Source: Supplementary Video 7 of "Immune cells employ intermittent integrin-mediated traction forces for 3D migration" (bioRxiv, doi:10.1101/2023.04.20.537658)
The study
The authors film immune cells inside human amniotic membrane tissue and inside reconstituted 3D collagen gels. They measure cell speed, directional persistence and the forces cells exert on the surrounding matrix, and test how acto-myosin activity, cell-matrix adhesion and microtubules affect migration.

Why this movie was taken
It is a close-up of a single cell of the human natural killer cell line NK92, embedded in a 1.2 mg/ml collagen gel (a network of fibres and pores). No drug treatment is mentioned for this movie. It is a single-panel brightfield time-lapse with no fluorescent marker, so grey levels are optical contrast only, and collagen fibres are not labelled. Images are 15 s apart; the printed clock (h:min:s) runs from 0:00:00 to 0:37:15 over 150 frames. Scale bar 10 µm. The paper does not say whether the images were filtered or background-corrected.

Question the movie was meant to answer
How do the shape and position of an NK92 cell inside a collagen gel behave over time, and how do the two relate?

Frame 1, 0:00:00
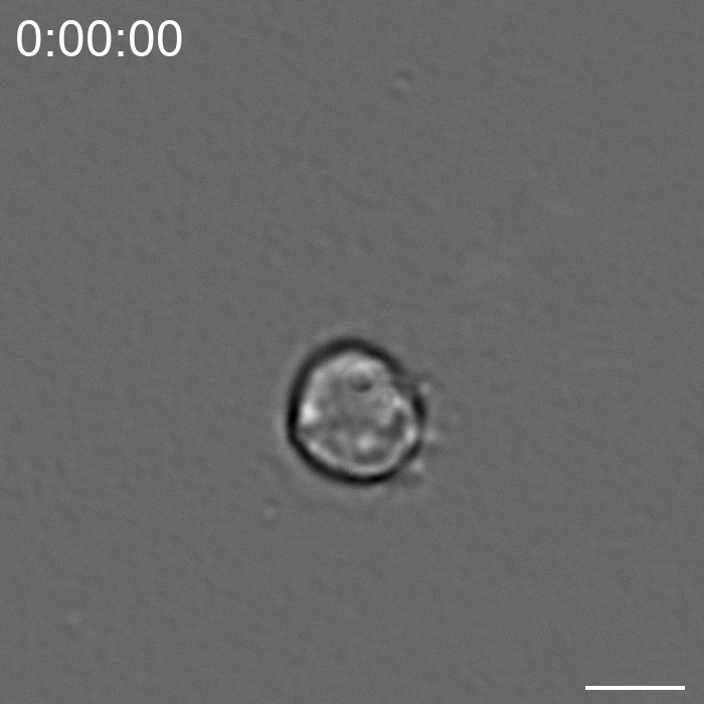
An NK92 cell, from a human natural killer line, sits in a collagen network whose fibres are not resolved here. Natural killer cells must travel through tissue to find infected or tumour cells. In other leukocytes, amoeboid movement in 3D relies on actin polymerisation pushing the front through pores, while myosin II tension in the cortex squeezes the rear and drives the cell body and its stiff nucleus forward. Adhesion to fibres can be weak and short-lived, since friction or wedging into gaps may give enough grip. Microtubules often restrain contractility and help maintain polarity. By following one untreated cell every 15 s, the experiment asks whether changes in its shape accompany its displacement.

At the start the cell is rounded and about 14 µm across, with no elongated front or trailing uropod, so it shows no clear migratory polarity. Its smooth, convex outline over most of the circumference suggests that cortical tension dominates. One flank is different: several small, irregular projections extend a micrometre or two beyond the cell edge. These could be short actin-rich protrusions, small blebs, or remnants of a retracted rear attached to fibres; a single brightfield frame cannot separate these. The granular interior probably reflects vesicles, organelles and the nucleus, but none can be identified with certainty.

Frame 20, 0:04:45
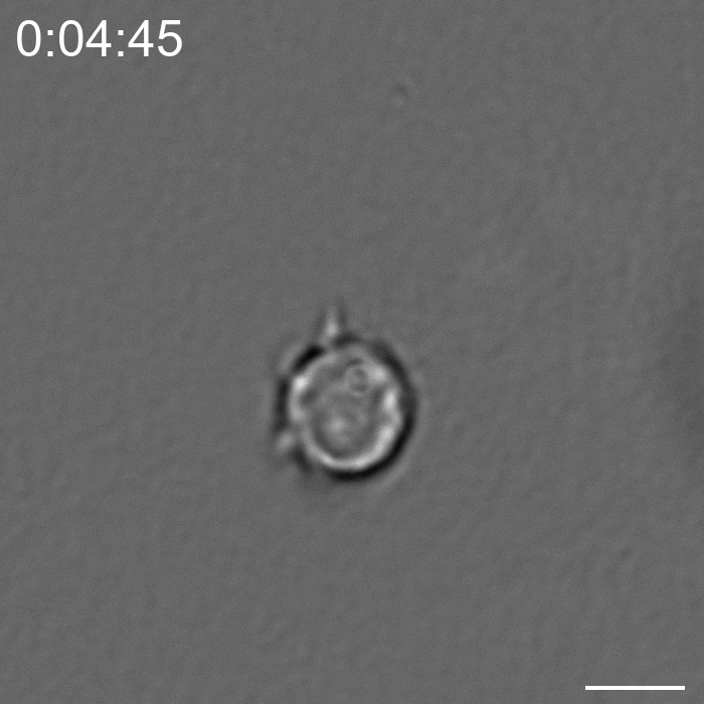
The NK92 cell is active at its surface but does not travel: over almost five minutes it stays rounded and its centre shifts by only about 1.5 µm. The projections on the first flank are largely gone by 0:00:45, and a rounded, bleb-like bulge stands there at 0:01:30. The body is briefly more angular at 0:02:30. A thin spike then appears on another side, is much reduced at 0:04:00, and reaches 3–4 µm at 0:04:45, while small projections now occupy the flank opposite the first. They appear and vanish in place rather than sliding along the edge, so rotation of the whole cell need not explain the change of site. A small ring-like mark over the cell keeps its place in the image to about 0.2 µm while the outline shifts, so it is probably an optical mark, not a vesicle.

The cell is probably testing the matrix with short-lived protrusions: actin polymerisation could drive the spike, and cortical pressure the bulge. Because no site lasts, no stable front forms, and local pushing yields little net movement. This turnover makes remnants of a retracted rear a less likely explanation for the initial projections.

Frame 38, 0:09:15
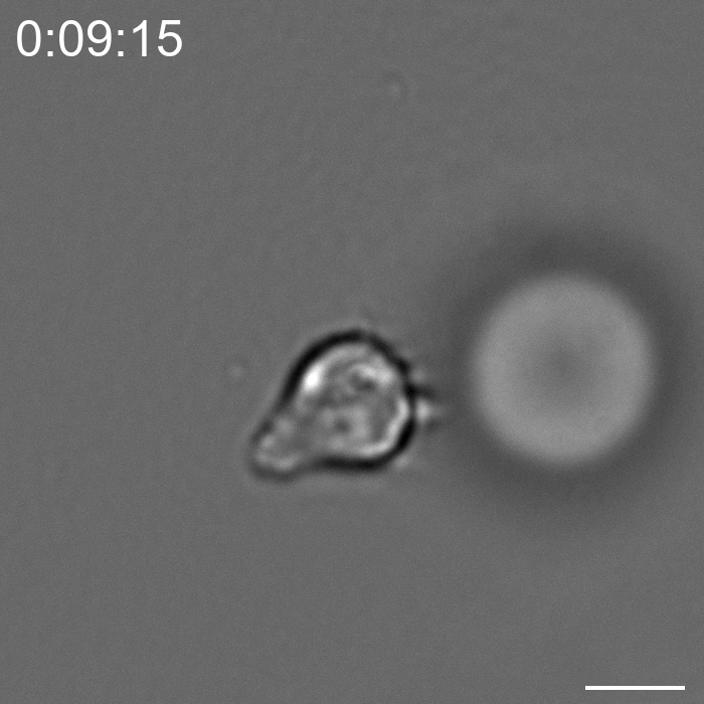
The NK92 cell has begun to polarise, concentrating its protrusive activity on one flank while the body stays put. Where small projections stood at 0:04:45, it extends a thin process by 0:05:30 that is forked at 0:06:45 and thicker by 0:07:00, when the neighbouring flank also straightens and carries a brief second spike. At 0:07:45 the process is no longer visible and a bright patch marks its site, so it has either retracted or tilted out of focus. A stub returns by 0:08:15 and is a lobe about 6 µm long and 5 µm wide by 0:09:15, stretching the cell to roughly 19 µm.

This reuse revises my earlier view that no site lasts: a locally weaker cortex, persistent actin assembly or an open pore could favour it. The granular lobe probably contains cytoplasm, unlike the earlier spike. Small projections opposite it could mark an emerging rear, or simply more probing. The cell centre moves less than 1 µm over the whole interval, so elongation precedes any clear translocation. The defocused round object shows no evidence of contact.

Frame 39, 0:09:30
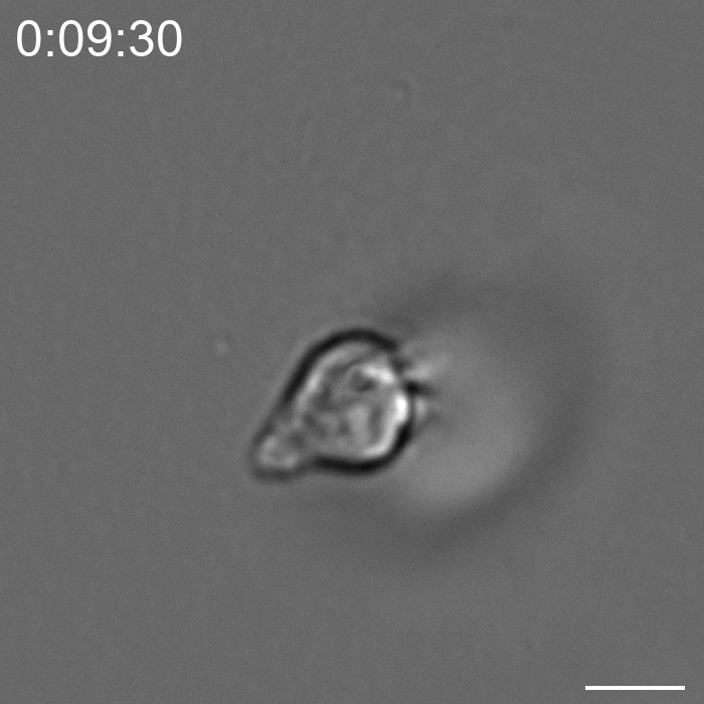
The NK92 cell holds its new long axis without travelling. The lobe keeps its place and length over these 15 s, and the flank leading into it looks straighter, so the cell tapers toward the lobe. The opposite edge stays where it was, and the cell centre shifts only about 0.3 µm. The lobe has therefore outlasted the earlier spike and bulge, but the bulk of the cell body has not followed it.

On the flank opposite the lobe, one short projection remains and a second streak now fans out beside it. These could be retraction fibres or small protrusions, or collagen fibres pulled taut, which would mean the cell is gripping the matrix there. The defocused object now overlaps this flank and may alter its contrast.

That object shifted roughly 12 µm in 15 s, about 50 µm/min, faster than leukocytes usually crawl in collagen. It is probably drifting at another depth, perhaps in fluid, and nothing shows the NK92 cell responding to it.

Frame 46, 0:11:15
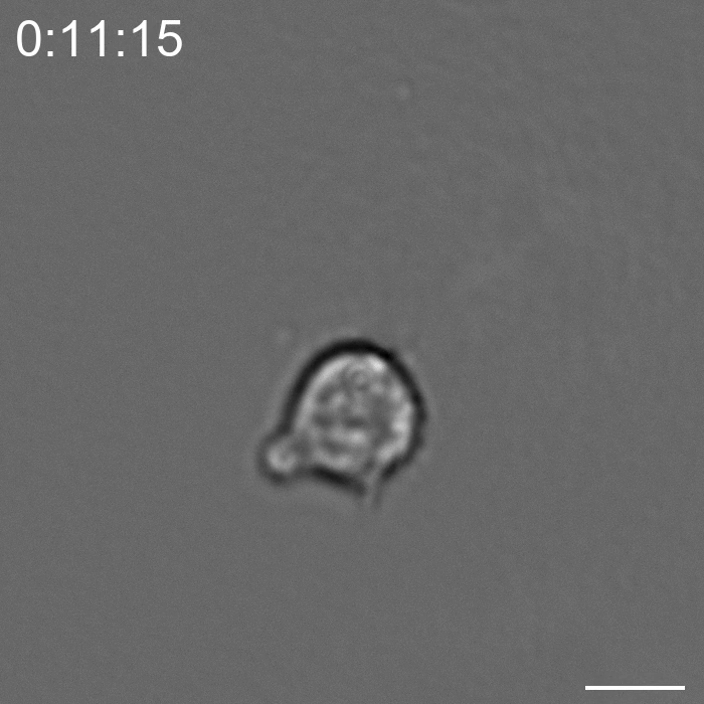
The NK92 cell is rounding up again while keeping its lobe, so it has not turned its new axis into travel. The lobe stays nearly in place but becomes a knob about 4–5 µm across, set off by sharper indentations. The neck could be narrowed by cortical contraction or a collagen pore; neither is labelled. The opposite edge bulges about 1 µm away from the lobe, so the body is not being drawn into it.

Small protrusions still form elsewhere. Those opposite the lobe splay up to about 4 µm at 0:10:00, after the drifting object has gone, so they were not its optical effect. They are largely gone by 0:10:30. Their rapid loss fits probing protrusions or released attachments better than a stable rear. A neighbouring flank becomes peaked at 0:10:00 and bears a tiny bleb-like bead at 0:10:45, gone by 0:11:00. The flank on the other side then sharpens into a corner and extends a thin, roughly 3 µm process by 0:11:15. This competing activity suggests that polarity remains weak.

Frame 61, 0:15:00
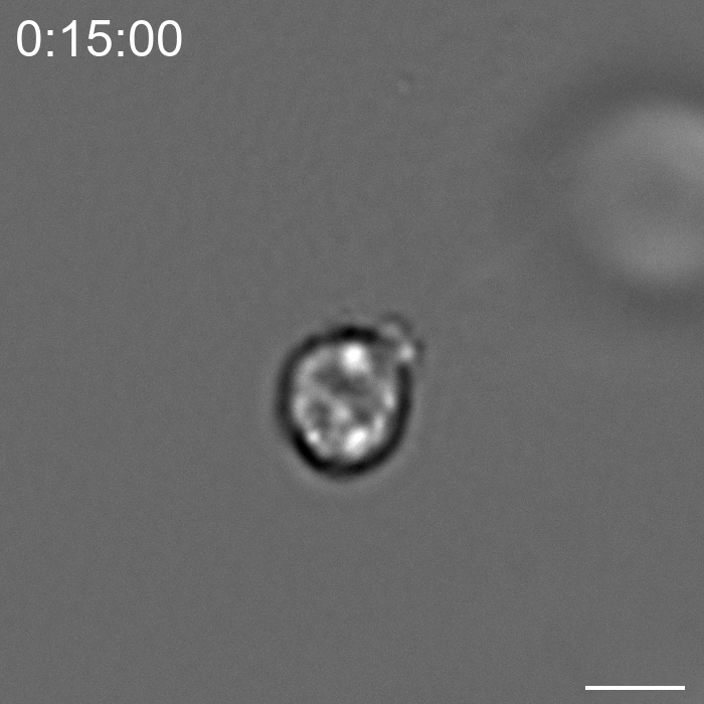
The NK92 cell abandons its lobe and shifts its surface activity to the opposite side. The lobe shrinks at 0:12:00, is a thin remnant by 0:13:00 and is gone by 0:14:30. It was therefore a reversible protrusion, not a lasting front. A short spike breaks out on the opposite flank at 0:11:45 and small beads line it from 0:12:00, before the lobe has gone. More spikes follow at 0:12:30 and a ruffled cap about 8 µm wide at 0:13:45, which shrinks to a remnant about 5 µm wide by 0:15:00.

The overlap hints at competition between sites, probably for actin or for pressure set by myosin, though matrix adhesion could also hold projections here. The body is angular at 0:14:30, then compact again, suggesting cortical contraction. The cell centre shifts only about 2 µm, along neither end of the old axis. Repolarisation still yields little travel.

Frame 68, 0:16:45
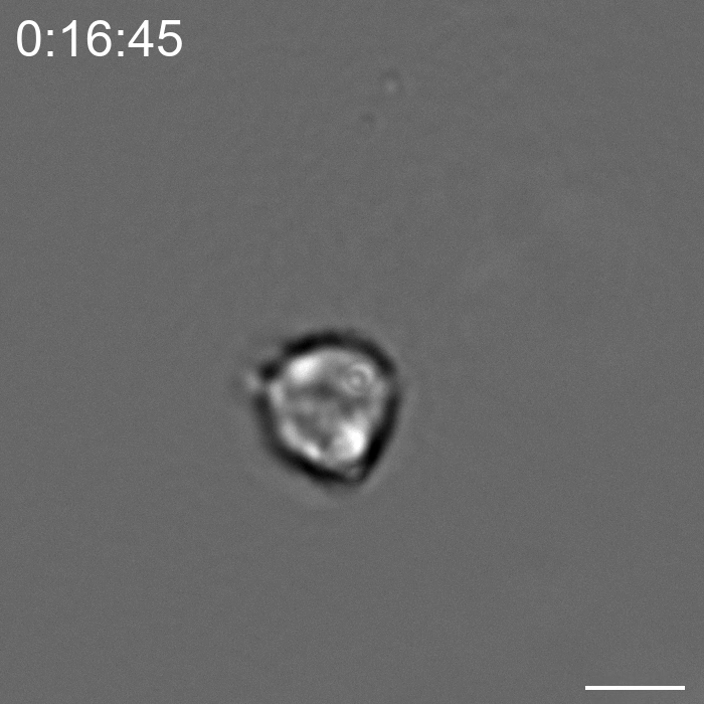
The NK92 cell gives up one protrusion site and starts two others, so its polarity is reset again. The knob left at 0:15:00 was not in final retreat: it regrows into a spiky fan 4–5 µm long by 0:15:30, then collapses to small beads by 0:16:00 and leaves a smooth edge by 0:16:45. The splayed shape points to actin-driven ruffling more than to a simple pressure bleb.

As the fan fails, the body becomes three-cornered. One corner sharpens into a point tipped by a tiny bead, and a small projection appears on another flank, each roughly a third of the way round the cell from the old site. Cortical tension pulling between a few attachments could produce this shape, but collagen confinement could too.

The cell centre moves about 2 µm away from the lost fan, with both edges shifting mostly after 0:16:15. Release there may have let the cell recoil or squeeze forward, but a displacement this small is not yet sustained migration.

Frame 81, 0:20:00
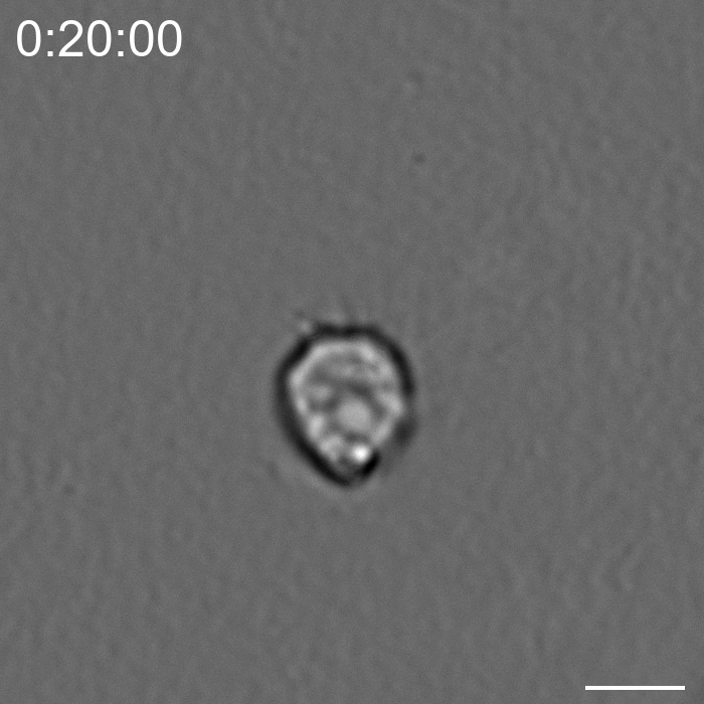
The NK92 cell keeps probing but still does not travel, and its one lasting asymmetry is a tapered end rather than a protrusion. The projection seen at 0:16:45 is gone within 30 s. Small beads then appear on the flank where the fan collapsed and just beside it, at 0:17:15 and 0:17:45. One stands out by about 2–3 µm at 0:18:30 and is lost by 0:19:00; fine spikes emerge on the end opposite the taper by 0:20:00. Such turnover suggests brief actin or bleb activity that fails to consolidate into a front.

The tapered end blunts around 0:17:15, sharpens again, and stays nearly in place while the cell reaches about 16 µm long. It could be an anchored or contractile proto-rear, or a corner wedged between fibres. The spikes opposite hint at a new axis, but the centre has moved only 1–2 µm, mostly sideways.

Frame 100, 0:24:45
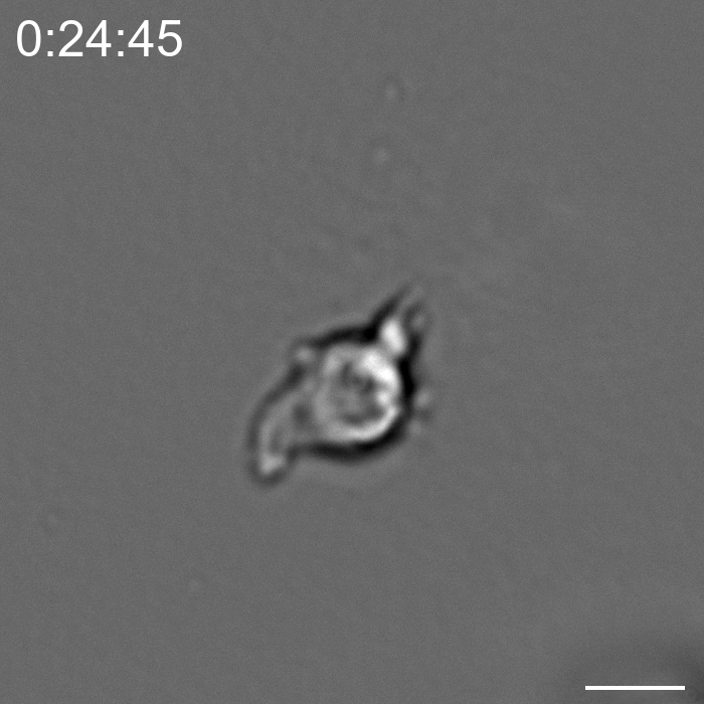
The NK92 cell makes its strongest polarisation so far, yet its rounded body stays within about 1–2 µm of its earlier place. A small projection emerges from the tapered end by 0:21:00 as the body behind it becomes rounder, and it is forked by 0:22:30, which weakens my reading of that end as a proto-rear. The process lengthens to 0:24:00 as its base spreads along the adjacent flank. By 0:24:45 it is a broad, curved lobe whose tip has swung sideways, while the rounded part has narrowed to roughly 10 µm. Cytoplasm has probably moved into the lobe, while the bulky nucleus may remain in the rounded part.

Spikes and small ruffles persist at the opposite end until 0:24:00; within 45 s this end is drawn into a forked point, and the cell spans about 24 µm. Actin could drive both ends outward, or attached fibres could hold the point as myosin contracts the body. Which end will lead is still undecided.

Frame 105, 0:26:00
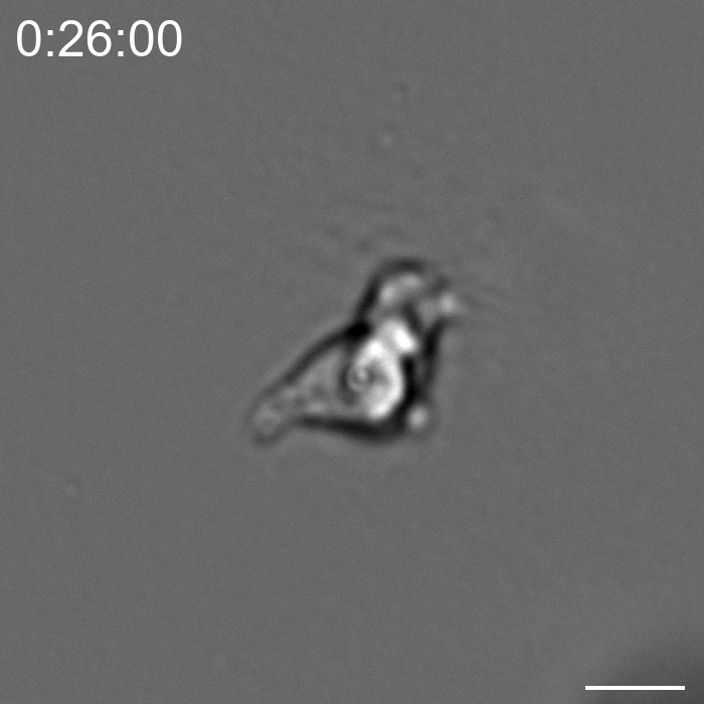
The NK92 cell's undecided polarity now tips toward the forked end, which becomes a growing front. The point fills into a process and lengthens by about 3 µm by 0:25:15. It then widens rather than lengthens, gaining a side knob at 0:25:45 and a rounded head about 8 µm across by 0:26:00. This outward growth makes fibres merely holding that end a less likely explanation for the point; actin assembly and cytoplasm entering under pressure are probable drivers.

The notch at the head's base stays almost fixed while the head expands, as expected if a collagen pore constricts the cell, although a contractile ring could look similar.

The former lobe straightens into a taper, and its tip shifts about 4 µm, mostly in the last 15 s. The cell shortens from roughly 27 to 23 µm, suggesting that myosin is pulling in a rear. The centre of the whole outline moves about 4 µm toward the head, but the rounded body behind the neck hardly advances, so the bulk has not yet followed. A small bead on the flank shows that side activity persists.

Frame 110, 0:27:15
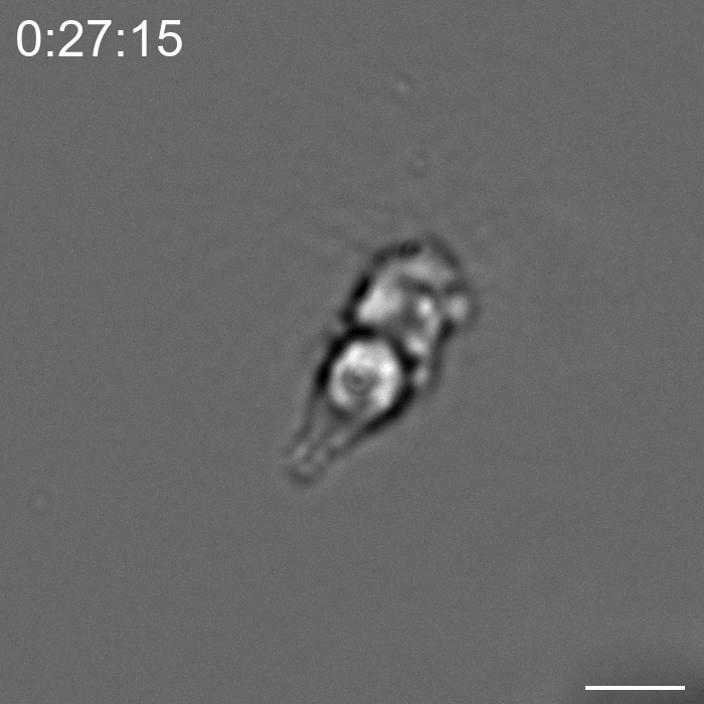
The NK92 cell now aligns into one front–rear axis, though its bulk still waits behind the neck. The tail swings about 25° into line with the head by 0:26:45, then stays put. Tension along the cell could straighten it in this way if its tip grips the matrix only weakly. The cell is back to about 27 µm long, so the shortening I credited to myosin pulling in a rear was not sustained retraction.

The head turns angular and spiky at 0:26:15, then broadens to about 12 µm and advances 2–3 µm, consistent with actin-driven growth and forward cytoplasmic flow. The bead on the rear flank is lost as the cell aligns; a knob persists beside the head.

Behind the neck, the body rounds into a compact sphere about 8–9 µm wide that keeps almost the same place. It probably holds the nucleus, whose stiffness could delay passage through a pore, but neither is labelled.

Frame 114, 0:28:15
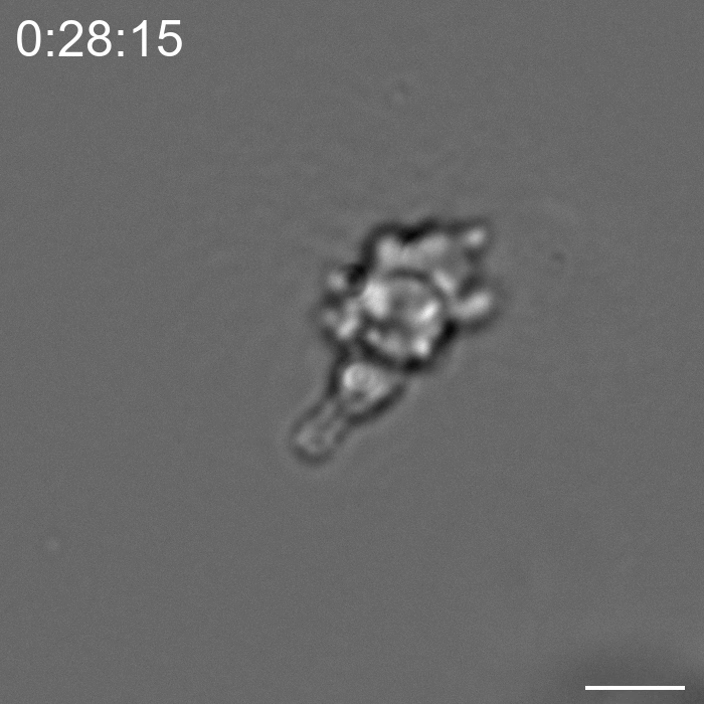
The NK92 cell now moves its bulk forward: the compartment behind the neck empties while the head fills. The rear sphere is still full at 0:27:30, then shrinks from about 8 to 6 µm wide by 0:28:15, as the front advances about 3–4 µm. Ahead of the neck, a rounded body about 9 µm across becomes distinct. Myosin contraction at the rear could be squeezing cytoplasm, and perhaps the nucleus, through the constriction. One edge of the neck stays within about 1 µm while the other slips back about 2 µm, so a fixed collagen pore is plausible but the cortex may reshape the neck too. An arc resembling the front of this rounded body already lay inside the head at 0:27:15, so the nucleus may have been partly through, or ahead of the neck, earlier than I suggested.

The tail becomes a blunt, narrow tube and its tip moves forward about 2 µm. Beads crowd one flank of the head by 0:28:15, and the knob opposite lengthens into a finger; raised internal pressure could produce blebs there, although actin-driven protrusion is also possible.

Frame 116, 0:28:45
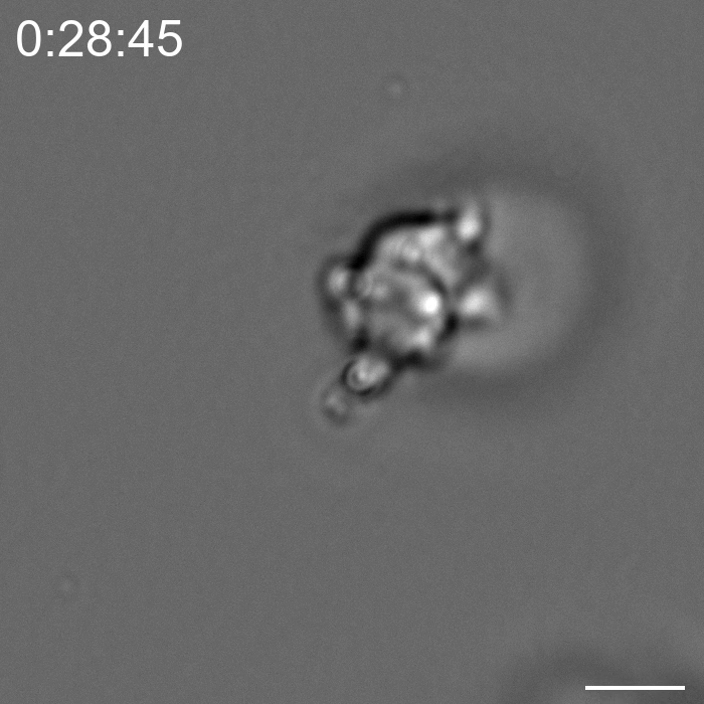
The NK92 cell is now retracting its rear, turning an elongated shape into forward displacement of the tail. The tail tip advances about 5 µm in 30 s, in two nearly equal 15 s steps, while the head's leading edge gains only about 1 µm, so the cell shortens from roughly 29 to 25 µm. Myosin-driven contraction is the likely force. Release of a weak matrix attachment would also let the tip recoil, though the similar steps give no sign of a single snap.

The rear compartment narrows further, to about 4 µm, which fits continued emptying into the head. In the head, the notched front smooths into a continuous arc, as cytoplasm filling it under pressure could produce, and the flank beads merge into fewer, rounder bulges, which favours blebs over spikes.

The tail was already shortening before the large defocused object drifted beside the head, so the object need not have triggered it.

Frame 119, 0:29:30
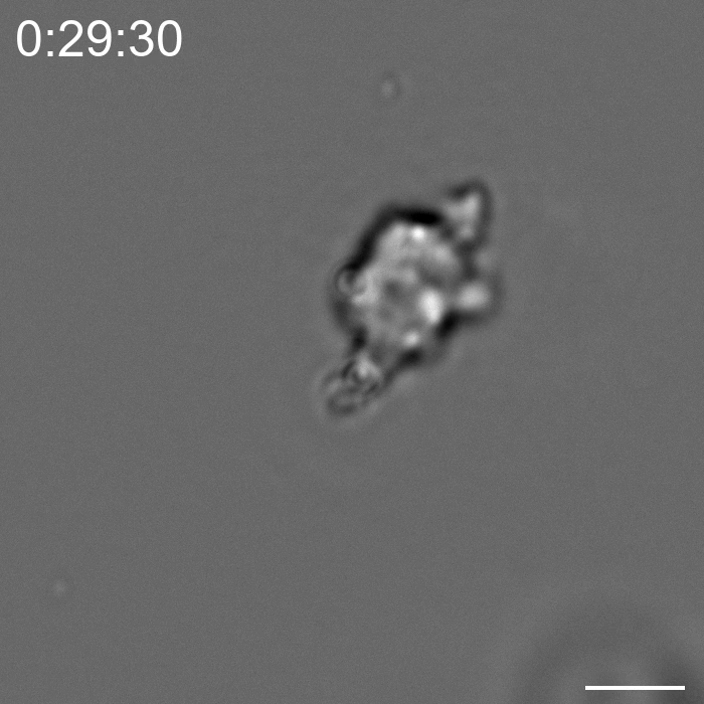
The NK92 cell pauses its tail retraction and concentrates protrusion at one corner of the head, roughly in line with the tail. The knob there grows by about 2–3 µm into a wedge, mostly by 0:29:15, while the rest of the front arc hardly advances. Its flared shape suggests actin-driven spreading, though pressure-driven inflow could contribute. Growth continues after the defocused object has left, so it is not that object's optical effect.

The flank bulges flatten toward the body, and the knob on the other side persists without growing, so activity is becoming more focused on the axis.

At the rear, the tail tip moves only about 1 µm, but the stub becomes broader, resembling the compact uropod of other leukocytes. It also looks wrinkled, and membrane left in excess as the rear emptied could be folding there, but the stationary ring-like optical mark crosses it and may add to the pattern. The internal arc in the head also fades, perhaps because the rounded body is settling into it, although a focus change could do the same.

